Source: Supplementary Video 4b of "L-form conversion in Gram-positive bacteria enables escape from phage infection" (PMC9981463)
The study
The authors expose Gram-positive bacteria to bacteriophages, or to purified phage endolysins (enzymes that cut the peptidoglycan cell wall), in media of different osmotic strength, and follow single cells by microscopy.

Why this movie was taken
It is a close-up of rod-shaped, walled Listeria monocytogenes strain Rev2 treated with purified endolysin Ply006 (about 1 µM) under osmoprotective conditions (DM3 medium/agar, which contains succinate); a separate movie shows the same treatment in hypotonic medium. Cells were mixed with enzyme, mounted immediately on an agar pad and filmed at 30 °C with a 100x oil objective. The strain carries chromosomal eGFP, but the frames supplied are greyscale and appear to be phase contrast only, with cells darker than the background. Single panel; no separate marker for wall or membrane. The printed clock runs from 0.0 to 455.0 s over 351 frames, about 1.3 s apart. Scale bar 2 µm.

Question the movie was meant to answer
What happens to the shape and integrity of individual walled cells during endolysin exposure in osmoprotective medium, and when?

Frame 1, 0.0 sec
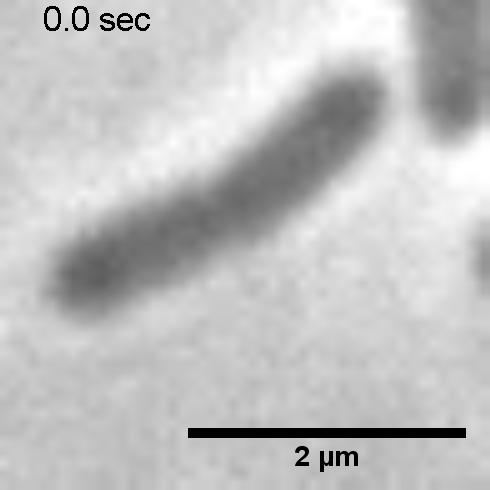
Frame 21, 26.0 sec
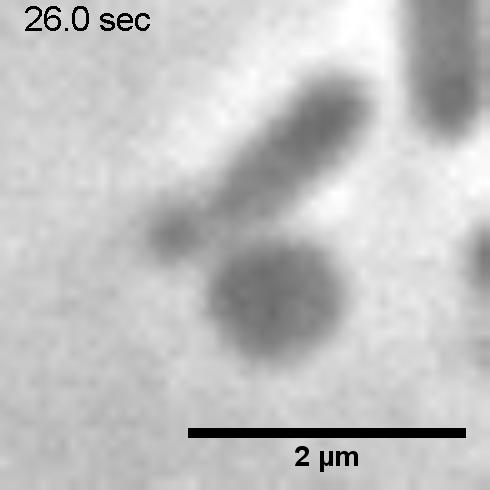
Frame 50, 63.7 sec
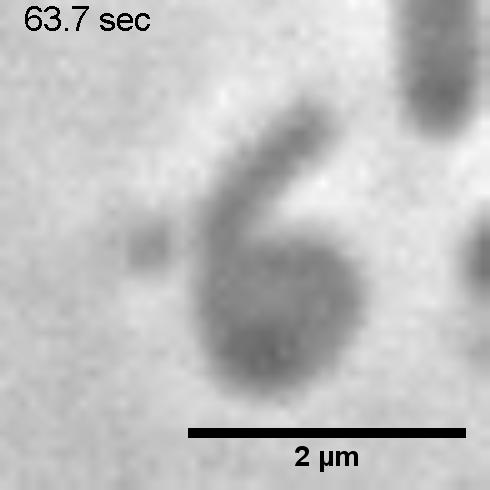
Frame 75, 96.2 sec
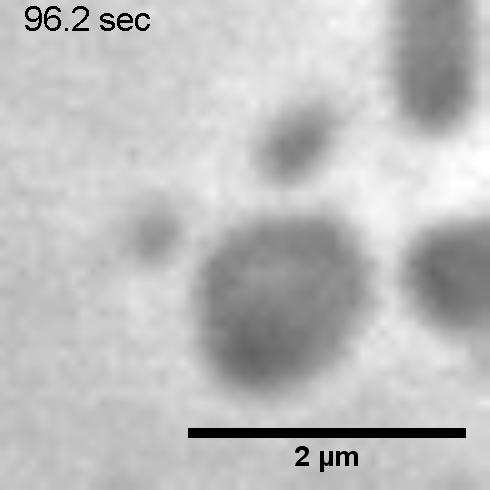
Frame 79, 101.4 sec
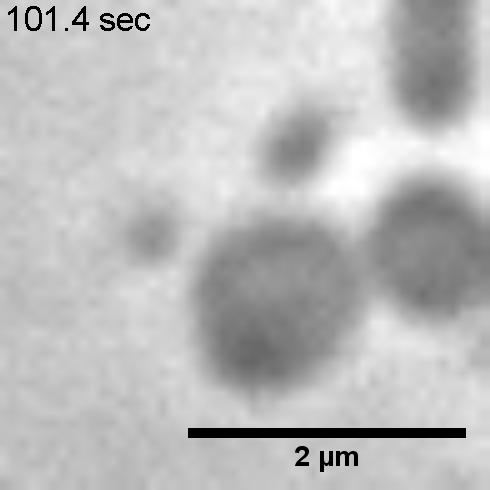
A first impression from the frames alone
The protoplast escapes by stick-slip: long creep broken by single-frame jumps, and the two halves drain about 40 s apart through one breach. Seen: a bleb appears within one frame (5.2–6.5 s) and stalls near 0.5 µm until about 17 s. One half then empties between 22.1 and 23.4 s. The other half stays a rod until 62.4 s, collapses by 63.7 s, and its tail parts by 66.3 s. The second cell's front also creeps and then rounds within one frame (98.8–100.1 s). Inference: steady wall cutting meets a threshold, such as a tear extending, a neck opening, or a local membrane-wall attachment letting go. Free hydraulic flow through a fixed hole should drain smoothly. The 40 s lag between halves sharing one bleb suggests each half has its own restraint, perhaps a partial septum or ring at the neck, or polar anchoring. Jump sizes and waiting times could measure how the remaining wall fails.

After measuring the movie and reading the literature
Soluble protein leaves a cut cell before the rest
When an enzyme cuts this bacterium's wall, in two of two cells with a paused bubble that could be followed from the start, green protein left the rod and the bubble turned green before the rod itself shrank; in the close-up cell one half then emptied in a single 1.3-second frame and the other about 40 seconds later.

The cause of the steps cannot be tested here: there is no wall, membrane, DNA or ribosome marker, no dose series and no fast imaging. What can be tested is whether the steps are real and what leaves the cell first.

A walled Listeria cell cut by endolysin grows a bleb at mid-cell within one frame and then pauses. Its left half empties in one frame (22.1-23.4 s), a step of 29 robust SD. Its right half does not wait, as the first reader thought: it thins and shortens for 40 s, losing about 43% of its signal, then lets go over two frames. That is one drop and one creep with release in one cell, not shown stick-slip. Stage motion and repeated frames do not explain it.

Video 4a shows the same cell with eGFP. During the pause both halves lose green, 24% and 32%, while their phase signal changes 3-5%, and the bleb brightens. A second cell with a paused bleb does the same: rod GFP falls 40% with phase unchanged, the bleb brightens, and about 20 s later the rod vanishes in one frame. That makes 2 of 2 such cells followed from onset. A long neighbour supplies a contrast: when one half blebs and empties, the other half keeps its green through the release. Sealed halves look like that; the focal cell's halves do not, so they most likely share cytosol.

Several measurements go the other way. A cell with no visible bleb lost GFP at constant phase before it rounded up, and another lost both together. Pole regions of the focal cell also lost phase. The bleb is paler than the rod only in the focal cell. Leak or dimming therefore remains possible, and transfer into the bleb is inferred.

The reader's argument that free flow should look smooth fails at 1.3 s per frame: by my estimate free flow would also end inside one frame. The pauses are the evidence for a hold; its nature is unknown. The pause is variable, since two cells rounded up with none, and attached blebs that persist also appear in hypotonic Video 3.

The source paper describes blebs filling while connected and then scission (Fig. 4). Fig. 3h, Fig. 1 and Supplementary Fig. 5 give no step timing and no GFP-against-density comparison. Fast bulging and slower swelling are known from E. coli under beta-lactams. I score a new case of a known kind; the early exit of soluble protein, in two cells, is the part to follow up.

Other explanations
1. Ordinary fast outflow as the lesion grows, undersampled at 1.3 s. Free flow through a hole of about 0.1 um should finish inside a frame (my estimate, not measured), so the jumps do not discriminate; the pauses do. 25%; overlaps with the favoured reading.
2. Sealed daughters opening at different times at the same site. For: bent constriction, non-round final body, and a cell that does behave this way in the same field. Against: both focal halves lose GFP from the same time, before either empties. 10%.
3. GFP dims or leaks out for another reason (membrane leak, bleaching), not transfer. For: the bottom cell loses GFP without a visible bleb. Against: the blebs brighten as rods dim in 2 of 2 cells, and neighbours change little over that window. 15% as the main cause of the GFP signal.
4. Stage, focus or codec artefact for the steps: under 3% in the focal cell.
5. Strict stick-slip: not shown; one drop, then one creep and release, is too few slips.

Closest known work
Nearest opened: PMC9981463 (source). Same: small protrusion, then filling with cytosolic content while connected. Left as new: timing of the steps, separate emptying of two halves, and GFP leaving the rod before phase density.
PMC8372035 (opened by keyword): E. coli under beta-lactams; bulging in seconds, swelling in minutes, then lysis. Same fast-slow-abrupt pattern; differs in organism, cause and outcome.
PMC5847170 (opened by keyword): lytic enzymes let the protoplast escape in Gram-positives; minute scale.
PMC7991099 (opened by keyword): E. coli L-form conversion at 10 min frames; no such steps in the passages read.
PMC3565739 (not opened, abstract only): theory of a critical wall-hole size for protrusion.
PMC10865782 (not opened, abstract only): sudden polar lambda lysis leaving a rod-shaped ghost.

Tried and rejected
Repeated frames: none. Whole-area threshold: insensitive, replaced by kymographs. Stage motion: rejected for focal steps, accepted as a confound for the top-left cell; slight jitter also at the bottom cell's jump (56-58). Codec lag: rejected for the focal cell. Bleaching: neighbours flat over the measured windows, though the right-hand cell's neighbour fell to 54 by frames 84-88. A misplaced ROI in a check (second cell, frame 204) was replaced in a check. My earlier statement that the bleb is paler than the rod is withdrawn as general: true only of the focal cell. After frame about 68 the fixed bleb ROI in a check no longer sits on the bleb and is not used.

